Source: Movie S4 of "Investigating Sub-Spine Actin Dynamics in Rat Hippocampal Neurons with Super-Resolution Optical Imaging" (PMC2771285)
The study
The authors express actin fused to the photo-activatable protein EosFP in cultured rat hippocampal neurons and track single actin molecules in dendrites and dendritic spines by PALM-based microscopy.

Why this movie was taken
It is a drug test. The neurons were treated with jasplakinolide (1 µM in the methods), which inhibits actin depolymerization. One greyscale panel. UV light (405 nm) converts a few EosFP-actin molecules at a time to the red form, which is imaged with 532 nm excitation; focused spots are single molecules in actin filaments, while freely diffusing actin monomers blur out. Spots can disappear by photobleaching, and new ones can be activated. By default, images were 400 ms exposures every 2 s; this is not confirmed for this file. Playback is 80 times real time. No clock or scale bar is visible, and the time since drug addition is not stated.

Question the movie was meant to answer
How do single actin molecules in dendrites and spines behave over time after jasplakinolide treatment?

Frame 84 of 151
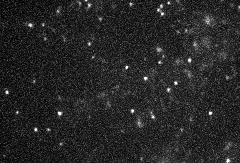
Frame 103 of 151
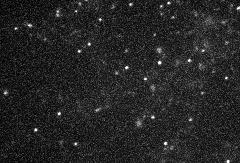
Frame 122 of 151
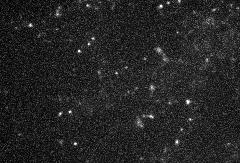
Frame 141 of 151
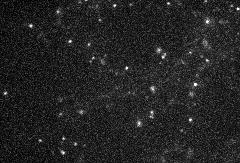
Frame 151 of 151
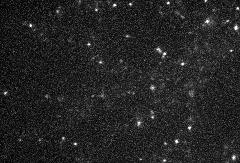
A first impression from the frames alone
A new hazy actin site appears late and persists to the end. Seen: a soft, broadened spot is absent from this exact place in the early sheets. It is present by about frame 99 and then shows at the same place in every later sheet frame, sometimes with a brighter core (frames 125, 129, 133). The notes followed fuzzy spots present from the start and did not flag this one. Established: jasplakinolide stabilizes filaments and can promote actin nucleation and aggregation. Inference: this could be a filament cluster that formed or grew during the recording, which matters because everything else here seems frozen. Alternatives are an old cluster entering focus, or an old cluster whose EosFP was photoconverted only late.

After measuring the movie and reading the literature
A blurred actin label probably switched on late
The hazy spot that appears late in this drug-treated neuron comes on within a single frame with about the light of one to two fluorescent labels, so it is more likely blurred label switching on than a clump of actin growing, although its arrival between two frames cannot be excluded.

An actin label in this movie is visible only after ultraviolet light converts it. A spot that appears can therefore mean that actin arrived or assembled, or that actin already present became visible. The first reader saw a hazy spot appear late and suggested a filament cluster built under jasplakinolide.

The limits come first. Total actin is not imaged, the broad spot never switches off before the end, and no control movie repeats the condition, so the cause of its appearance is inferred.

The spot is real, at one site. At x 152, y 88 the signal jumps at frame 96, 11.5 standard deviations above the frames before, and stays to frame 151. It is broad, about 2 pixels against 1 for sharp molecules. The site was not quite empty: a weak spot within a pixel was linked in frames 1-61. That signal had faded to the level of ordinary haze just before onset, the 78th percentile of random sites.

The manner of appearance argues against growth. A one-frame step fits better than or as well as any ramp up to 12 frames. A second small rise, best placed near frame 121, is a compact source at the same place, partly lost from about frame 142. Other broad sites behave alike: of 9 re-found broad rises, 8 are best fitted by a single-frame step, though only 5 of 9 are clear above noise.

One result weakens a single-molecule reading. With clipped pixels excluded, the site is brighter than all 15 of 15 isolated sharp events, and its added flux exceeds 13 of 15. One to two labels is the safer estimate, and arrival of a small labelled object keeps about 15%. No approaching blob is seen beforehand, but a fast arrival would be missed. There is no burst of new spots at frame 96 that would show a conversion pulse.

A focus excursion widened sharp spots by about 20% near frames 70-75 but had reversed before frame 96, and the persistent fuzzy spots do not step then. Drift is small.

Persistence for 56 frames exceeds the main 12-frame bleaching time, but the authors report a slow 3%, conspicuous in treated cells, and 87 tracks here last at least 30 frames. The paper states that molecules are continually activated. Figures 2, 3, 4, 6, S1 and S2 do not show this event. Apparent clusters from switching labels are known in PALM.

Verdict: late one-frame onset confirmed at one site; emptiness beforehand only partly; a newly formed cluster not supported; label switching the likeliest cause, about 75%, untested.

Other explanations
1. Arrival of an already-lit, labelled object or molecule that bound there, about 15%: no approaching blob in f89-95, but an arrival between samples would be missed, and flux above a typical single label fits it. A jump from the haze at (152,73), 15 px away, is not supported: that haze fades gradually and still has signal at f91-100. 2. New or growing filament cluster (first reader), about 5%: predicts a gradual rise with several labels; seen instead is one step of 1-2 label brightness, then one small step, partly lost at f142. Slow growth of total actin cannot be measured here. 3. Already-lit cluster entering focus, about 4%: the focus excursion was over by f91-95 and the two persistent fuzzy spots do not step at f96; a purely local depth change is not excluded. 4. Noise, compression, splice or drift, below 1%.

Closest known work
Nearest: PMC2771285 (source, opened): activation, blur and slow bleaching are stated; this event is not. PMC7536177 (opened, passages): single photoswitchable proteins such as mEOS3.2 are detected repeatedly and can give apparent clusters; same warning, but isolated molecules on supported bilayers, no neurons. PMC3022016 (opened, passages): tdEos actin-binding probe for PALM in spines; same fluorophore family, reversible probe, no such event in the passages read. PMC6611809 (opened, passages): miuraenamide A, related to jasplakinolide, aggregates actin in endothelial cells after 1 h and nucleates actin in vitro; relevant to the cluster rival, different drug and cell. PMC3520911 (abstract only): photoblinking overcounting in PALM. What is left as new: only the description of this one site; no new biology is shown.

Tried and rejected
Focus shift as cause (real excursion about f56-90, over before f96). Stage drift. Relocation of the haze at (152,73). Visible approaching blob (none in f89-95). Gradual onset (ramps of 3-12 frames fit no better than one step). Pulse timing (no periodicity or surge in births). Shape-fluctuation test for confined motion: uninformative. Withdrawn from my first draft: that the brightness equals one typical molecule (the clip-corrected test puts it above 15 of 15 sharp events); that the site clearly held actin right up to onset (78th percentile only); and that (189,152) is a clean on-off example (only 4-5 frames after its fall). Unresolved: 8-bit clipping, unconfirmed frame interval and pixel size, no total-actin channel.

